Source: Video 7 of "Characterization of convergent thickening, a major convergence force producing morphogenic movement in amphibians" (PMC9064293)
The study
The authors cut pieces of tissue from early Xenopus laevis embryos and film them in culture, to learn which shape changes and forces each region produces by itself, free of the rest of the embryo.

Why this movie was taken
It shows one sandwich explant covering the dorsal 180° of the marginal zone, listed without any treatment. Two matching pieces are pressed inner face to inner face under cover glass so that their edges heal, then released. The explant contains the involuting marginal zone (IMZ; the lower, vegetal side, generally less pigmented) and the non-involuting marginal zone (NIMZ; the upper side). Single grayscale panel of the explant surface; no fluorescent marker is mentioned and brightness is not a molecular signal. Stage 9.5 to 16, from 1 h before to 9 h after the onset of gastrulation (Stage 10), 3 min per original frame; the file appears to repeat most frames. No clock is printed. Scale bar 500 µm.

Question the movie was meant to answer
How does the outline of the isolated explant change over time, and do its upper and lower regions behave alike or differently?

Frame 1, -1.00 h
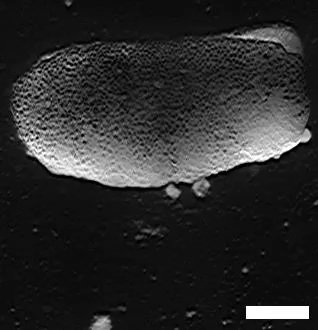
The dorsal marginal zone is the belt of cells that will form notochord, somites and posterior neural tissue, here isolated as two sheets healed inner face to inner face. Each has a superficial epithelium over motile deep cells. In the intact embryo, the IMZ rolls inward over the blastopore lip while the NIMZ spreads to replace it outside. Known cell behaviours include convergent thickening (the tissue narrows as it gets thicker) and, from mid-gastrulation, mediolateral intercalation, in which deep cells wedge between one another so that the tissue narrows and lengthens. With no embryo to pull on it and nowhere to involute, any change in outline must come largely from forces made within the explant, and the movie tests whether IMZ and NIMZ make the same ones.

An hour before gastrulation onset, the explant is still a broad slab, about 2.3 mm mediolaterally and half that along the animal–vegetal axis, with no waist or protrusion. Pigmented epithelial cells tile the upper region and grade into the paler, yolkier vegetal margin, with no sharp IMZ–NIMZ boundary. The rim is mostly smooth, suggesting good healing; a pale strip at one upper corner is probably the partner sheet or exposed deep tissue, and a few loose cells or clumps lie along the vegetal edge.

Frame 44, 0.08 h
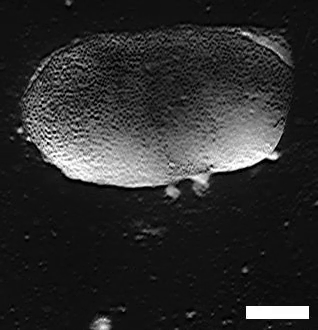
The explant is already narrowing on its own before mid-gastrulation intercalation would be expected to begin. Its mediolateral width falls about 9%, from roughly 2.35 to 2.15 mm, fastest early and then steadily, while its midline animal–vegetal height rises by only about 7%. The flanks draw inward and the corners round off, most obviously at one lateral end of the IMZ. This probably mixes early convergent thickening with tissue rounding up under surface tension after cutting; added thickness would be the discriminator, but a surface view cannot show it.

The epithelium is also closing over exposed tissue: the pale corner strip thins, and pigmented cells, probably from the partner sheet, appear along its outer side, supporting continued healing. Near the vegetal midline, a patch of small, dark-rimmed cells becomes distinct beside a shallow notch. These may be bottle cells constricting their apices, which suits Stage 10, but shading could contribute. No neck or extension distinguishes IMZ from NIMZ yet.

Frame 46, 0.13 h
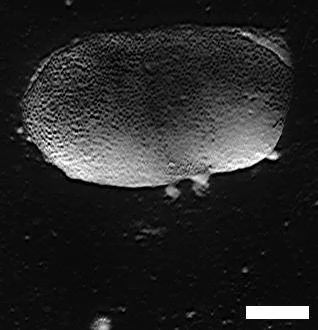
The explant keeps narrowing, though too little to see by eye. Surface tracking shows the opposite flanks drawing together by about 10 µm in these three minutes, the same steady pace as over the previous half hour and less than half a percent of the width. The onset of gastrulation therefore brings neither a pause nor an abrupt contraction: whatever began pulling the tissue in beforehand simply continues. IMZ and NIMZ still share one rounded outline.

The small, dark-rimmed cells beside the vegetal midline notch keep their place, so the patch is not a one-frame shading effect. That modestly favours the bottle-cell reading, since apical constriction gathers pigment into shrinking apices over tens of minutes, but no individual apex can be seen shrinking here. The pale corner strip and the clumps attached to the vegetal edge also persist, with no measurable further healing.

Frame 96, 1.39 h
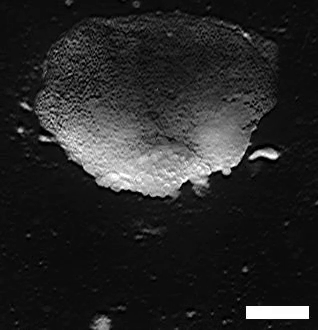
The IMZ is now converging harder than the NIMZ, so the two no longer share one rounded outline. The explant's greatest width falls from about 2.15 to 1.95 mm and its height rises from about 1.3 to 1.5 mm, but the lower flanks narrow by roughly a fifth while the upper region changes little. Debris left behind at one flank marks the inward retreat.

The midline patch darkens and condenses by about 0.76 h, then retracts about 300 µm animalward, away from the vegetal edge, as a dark, creased line. This strengthens the bottle-cell reading: constricting apices would concentrate pigment and pull on neighbouring epithelium. The midline surface just animal to it shortens from about 0.5 to 0.33 mm, so the IMZ surface shrinks in both directions. That fits convergent thickening plus bottle-cell contraction and argues against intercalation-driven extension yet, although thickness itself is unseen and surface tension may contribute.

From about 0.9 h, large, pale, rounded cells appear vegetal to the crease, first near the notch and then along the edge. They are probably yolky vegetal or deep cells uncovered as the epithelium retracts. The pale corner strip almost disappears, consistent with further healing.

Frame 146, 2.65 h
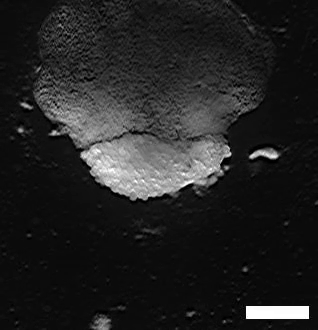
The IMZ is now forming a waist that the NIMZ does not share, while a blastopore-like groove spreads from the midline to both flanks. The dark crease reaches one flank by about 2.0 h and the other by about 2.4 h, resembling the dorsal-to-lateral spread of bottle cells in the embryo, though individual apical constriction is not resolved. Its midline part stops retreating at about 2.0-2.3 h. From about 2.55 h pigmented epithelium there begins to bulge vegetally over the pale cells, so retraction has already turned into re-advance.

At crease level the tissue narrows from about 1.5 to 1.18 mm, yet the greatest width, higher up, stays near 1.9 mm. Convergent thickening probably drives this local squeeze, perhaps helped by tension along the groove; mediolateral intercalation could be starting by now, since it begins near 2 h in such explants (PMC5896886).

The explant also lengthens, its animal edge passing out of view while its vegetal edge barely moves. Most of this comes from the NIMZ side: surface points along the lower NIMZ midline move apart by over a third while the NIMZ hardly narrows, so it is spreading rather than converging.

Vegetal to the groove, large, pale cells now form a distinct cap, probably yolky endoderm with some exposed deep cells. Much of the lowest tissue may therefore not be IMZ, which more likely lies just animal to the groove.

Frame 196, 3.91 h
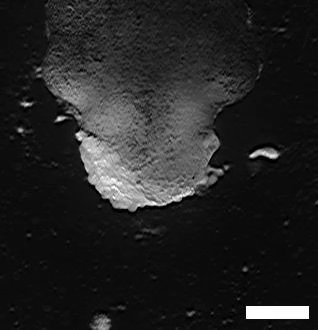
The dorsal IMZ now drives vegetally over the pale cell cap, reversing the earlier retraction. Its pigmented epithelium pushes out as a tongue just to one side of the midline, nears the vegetal margin by about 3.5 h, then broadens laterally. Its front advances roughly 450 µm while the vegetal edge moves only about 90 µm, mostly after 3.2 h, so the pale cells are being covered or tucked inward rather than pushed ahead; a surface view cannot distinguish these.

The groove disappears first where the tongue starts and fades on one flank by 3.9 h. Bottle cells respreading, together with extension of the IMZ behind them, is the likeliest cause: a companion dorsal explant, described by its authors as showing bottle-cell retraction and spreading, goes through the same sequence. The advance resembles a blastopore lip closing over the yolk plug, but it need not be involution.

The waist narrows modestly, from about 1.15 to 1.05 mm. Mediolateral intercalation, expected by this stage, probably now joins convergent thickening, though no individual cells can be followed. A dark midline furrow becomes visible in the IMZ. The NIMZ also narrows, from about 1.9 to 1.75 mm, and its central surface near the waist now narrows and lengthens at similar rates, roughly 15% per hour, so it too is starting to converge and extend.

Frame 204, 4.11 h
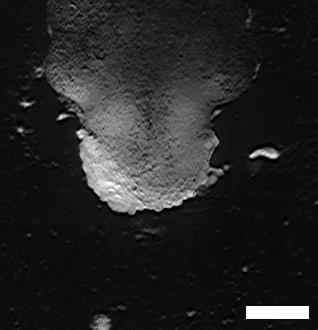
The explant keeps converging and extending, and its vegetal edge continues the advance that began during the previous interval. The tongue still moves fastest, at about 250-270 µm per hour just behind its front: a small dark pit there shifts roughly 45-50 µm toward the vegetal edge in 12 minutes. The margin ahead of it advances about 25-35 µm, close to its pace late in the previous interval. There the thin pale rim becomes scalloped with rounded cells. On this side the epithelium now covers most of the pale cells and crowds up behind the slower margin; pale cells remain broadly exposed toward the opposite flank.

The waist narrows by about 30 µm and the widest NIMZ by about 50 µm, each only 2–3%. The NIMZ's steady inward retreat modestly supports its own convergence, although pull from the adjoining IMZ could contribute. Between two paler ridges, the dark midline furrow marks the IMZ's axis. Intercalation among deep cells remains the likely driver of IMZ extension at this stage, but the opaque epithelium hides it.

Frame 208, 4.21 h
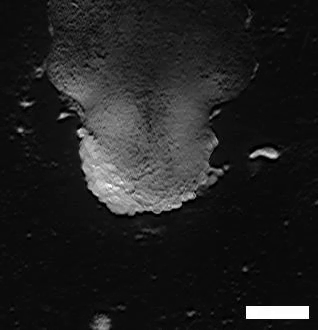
The explant keeps converging and extending at much the same pace, with no new behaviour in these six minutes. The IMZ's pigmented epithelium still advances over the pale cells: the pit behind its front shifts about 20–25 µm vegetally, close to its earlier rate, while the margin directly ahead moves only about 10 µm. The neighbouring edge of the pale cap stays nearly still, so extension remains focused along the tongue.

The pit also flattens from a round hole to a faint slit, and the short crease animal to it grows longer. Because the sheet arrives faster than the margin moves away, its leading part is being compressed and is probably folding as it rides over or tucks in the cells beneath; farther animally, toward the waist, the surface is stretching. The individual cell changes are unresolved.

The waist and the widest NIMZ each draw in by only about 1%, mostly on one flank, near the limit of measurement. This fits continued convergence in both regions, without separating active NIMZ narrowing from pull by the IMZ.

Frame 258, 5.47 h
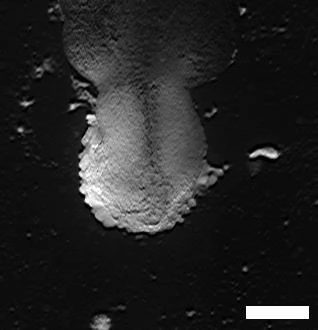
The IMZ is now converging and extending strongly, while the NIMZ clearly narrows too, but less sharply. The narrowest neck falls from about 1.02 to 0.73 mm and shifts animalward. From neck to tip, the explant lengthens from about 0.8 to 1.15 mm, partly because the neck is spreading into higher tissue. The widest NIMZ drops from about 1.65 to 1.35 mm. Its central surface narrows about 30% per hour but lengthens only about 15% per hour just above the neck and hardly at all higher up, so this is mostly convergence, perhaps with thickening; pull from the IMZ is still possible.

A dark midline furrow lengthens between two paler ridges. Deep cells are probably organizing into notochord flanked by thicker somitic mesoderm, with mediolateral intercalation driving elongation, but neither tissue is resolved here.

The vegetal margin advances about 150 µm and nearly stalls after roughly 5 h, yet the pigmented surface behind it keeps arriving at 250–290 µm per hour. The leading part of the sheet is therefore squeezed to about half its length and creases, as it is covering, folding or tucking under rather than stopping. From about 5.05 h, an oblique pale band widens along the vegetal flank on the tongue's side, with rounded cells beyond it, so covering there is still incomplete.

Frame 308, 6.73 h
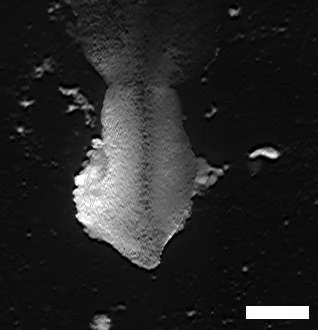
The axial IMZ is now extending as a narrow midline-led point, pushing through the pale cell cap. The tip advances only about 20–25 µm per 12 minutes until roughly 5.9 h, then about 60 µm, totalling nearly 300 µm. The midline surface behind it moves farther, over 400 µm, so the extending sheet catches up with the stalled margin and overtakes it. The pale cells stay mostly along the flanks, where one clump barely moves, and the last crease behind the epithelial front fades by about 6.5 h. Extending tissue has probably outrun or buried the yolky cells at the tip.

The neck narrows from about 0.73 to 0.53 mm at nearly the same level, while neck-to-tip length grows from about 1.15 to 1.45 mm. This fits mediolateral intercalation in deep cells, hidden here. The dark midline furrow sharpens and reaches close to the tip, consistent with a notochord between somitic tissue; dorsal explants of this kind do form both (PMC5896886).

The visible NIMZ also narrows, from about 1.35 to 1.15 mm, and lengthens slightly near the neck, about 15% per hour. The furrow now marks its lower midline, supporting prospective neural convergence, though IMZ pull may still contribute.

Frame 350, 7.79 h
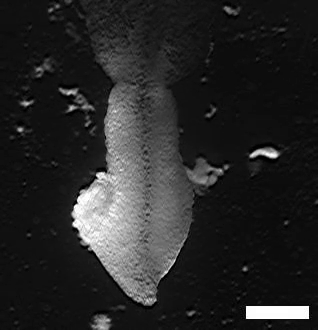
The IMZ keeps converging and extending at a steady pace, with stretching spread along most of the shaft rather than confined near the neck. The tip advances about 290 µm, roughly 45–50 µm every 10 minutes, and neck-to-tip length grows from about 1.45 to 1.75 mm. Tracked along the midline, the surface lengthens by about 22–25% from the neck to two-thirds of the way down, while the last 0.4–0.5 mm hardly stretches and is carried along. Mediolateral intercalation has probably progressed into more posterior mesoderm, which lies toward the neck, as in other Xenopus explants (PMC5896886), leaving the anterior end passive.

The upper end of the pale-cell mass on one flank moves vegetally about 270 µm, roughly twice as far as the midline beside it, while its bulge moves less. The mass is therefore sliding or compacting and does not mark how far the axis itself extends. The opposite clump stays put, tethered by a strand, as the flank slides and narrows past it.

The neck tightens from about 0.53 to 0.44 mm. The midline furrow narrows into a row of dark pits, perhaps epithelium creasing over a narrowing notochord. The visible NIMZ surface narrows by nearly a fifth and lengthens by about a tenth near the neck, but it remains a broad flare; much of its length is out of view.

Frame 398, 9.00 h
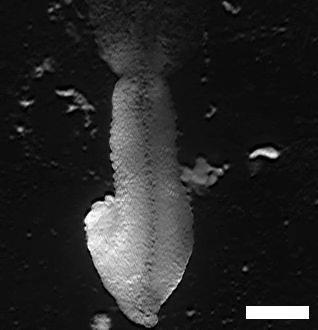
The IMZ is still converging and extending, only modestly more slowly. The tip advances about 170 µm in 72 minutes, roughly half its previous rate, but midline tissue just behind it moves about 230 µm, so part of the advance is spent as surface crowds or tucks in at the tip. Neck-to-tip length still grows from about 1.75 to 2.0 mm, and the NIMZ again drifts slowly animalward as the shaft lengthens. The midline surface stretches by about 17% near the neck, 28% in the middle of the shaft and less than 10% beyond it, fitting mediolateral intercalation acting mainly in more posterior tissue.

The neck narrows from about 0.44 to 0.36 mm, and the midline pits remain aligned. The pale mass draws inward and its vegetal rim smooths, probably as epithelium covers it. The shaft's flank becomes more scalloped, perhaps because crowded epithelial cells bulge as the tissue narrows; somite segmentation is not established.

The visible NIMZ surface narrows by about a tenth and lengthens slightly near the neck, but stays flared. Both regions therefore converge without an embryo, the IMZ earlier and more strongly; the NIMZ's total extension remains unmeasured because its far end is out of view.

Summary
The dorsal marginal zone reshapes itself without the rest of the embryo, using forces made within the explant. From -1 to about 1.4 h, the slab narrows steadily from roughly 2.35 to 1.95 mm, with the IMZ side pulling in hardest. A dark midline crease, probably bottle cells, condenses by about 0.8 h, retracts some 300–350 µm animalward by 2.0 h and spreads to both flanks by 2.4 h, uncovering pale, probably yolky cells. Tissue traced back from the final neck shows that the midline IMZ surface shortens from about 0.5 to 0.3 mm by 2.0 h. Shrinking in both directions fits convergent thickening plus bottle-cell contraction; thickness is unseen here, but sagittal area does grow in explants of this kind (PMC5896886). From about 2.55 h, the movement reverses: pigmented epithelium respreads over the pale cells, and the IMZ surface lengthens to about 0.9 mm by 3.9 h. By 5.5 h the IMZ is a thick shaft with a midline furrow, and by 9 h it reaches about 2.0 mm from neck to tip with a neck near 0.36 mm. Work on similar explants attributes this elongation mainly to mediolateral intercalation of deep cells, hidden beneath the epithelium (PMC5896886). Late stretching is spread along the neck and middle of the shaft, probably more posterior mesoderm, while the tip is carried along.

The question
The outline changes from a broad slab (-1.00 h) to a tapered shape (1.39 h), then a waisted one (2.65–4.11 h), then a long IMZ shaft below a flared NIMZ (5.47 and 9.00 h). The two regions behave partly alike: both converge. They differ in timing and strength. The IMZ narrows first and more, and extends strongly. The NIMZ spreads along its length with little narrowing at 1.4–2.65 h, then converges, fastest at about 4–6.7 h (some 30% per hour). Its visible lower part meanwhile lengthens by only about 10–15% per hour, so it extends weakly within view. The movie answers the outline question clearly for the IMZ but only partly for the NIMZ, whose animal end leaves view by about 2 h. Total NIMZ extension cannot be measured, and its narrowing may include pull from the IMZ. In a companion dorsal 180° explant filmed whole, the NIMZ plainly elongates too; in a ventral one, the crease retracts but the pale cells stay exposed and no shaft forms, so elongation belongs to dorsal tissue.

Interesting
1. The crease retracts, spreads from midline to flanks, and epithelium then re-covers the pale cells. A companion dorsal explant repeats this, and its authors describe it as bottle-cell retraction and spreading, so the sequence seems built into the tissue. I am fairly confident of that, but not of how much respreading and how much IMZ extension drives the re-advance. Membrane and F-actin imaging, with sections, would show apical area and whether pale cells are covered or tucked inward.

2. The pale mass stays on one flank and slides along it, yet the shaft remains nearly straight and its furrow central. Axial extension may tolerate uneven yolky load, although uneven cutting could explain the asymmetry. I am sure of the asymmetry but unsure of its meaning. Adding or removing pale cells on one side, then measuring bending and extension rate, would test this.

3. The midline furrow, visible by 3.9 h, sharpens into a row of pits by 7.8 h, while one flank becomes scalloped. The epithelium may be folding over a narrowing notochord and crowding laterally; the scallops might instead reflect somites. Dorsal 180° explants do form notochord and somitic tissue (PMC5896886), but my confidence about these surface features is low. Notochord and somite staining, plus live imaging of both layers, would distinguish these.

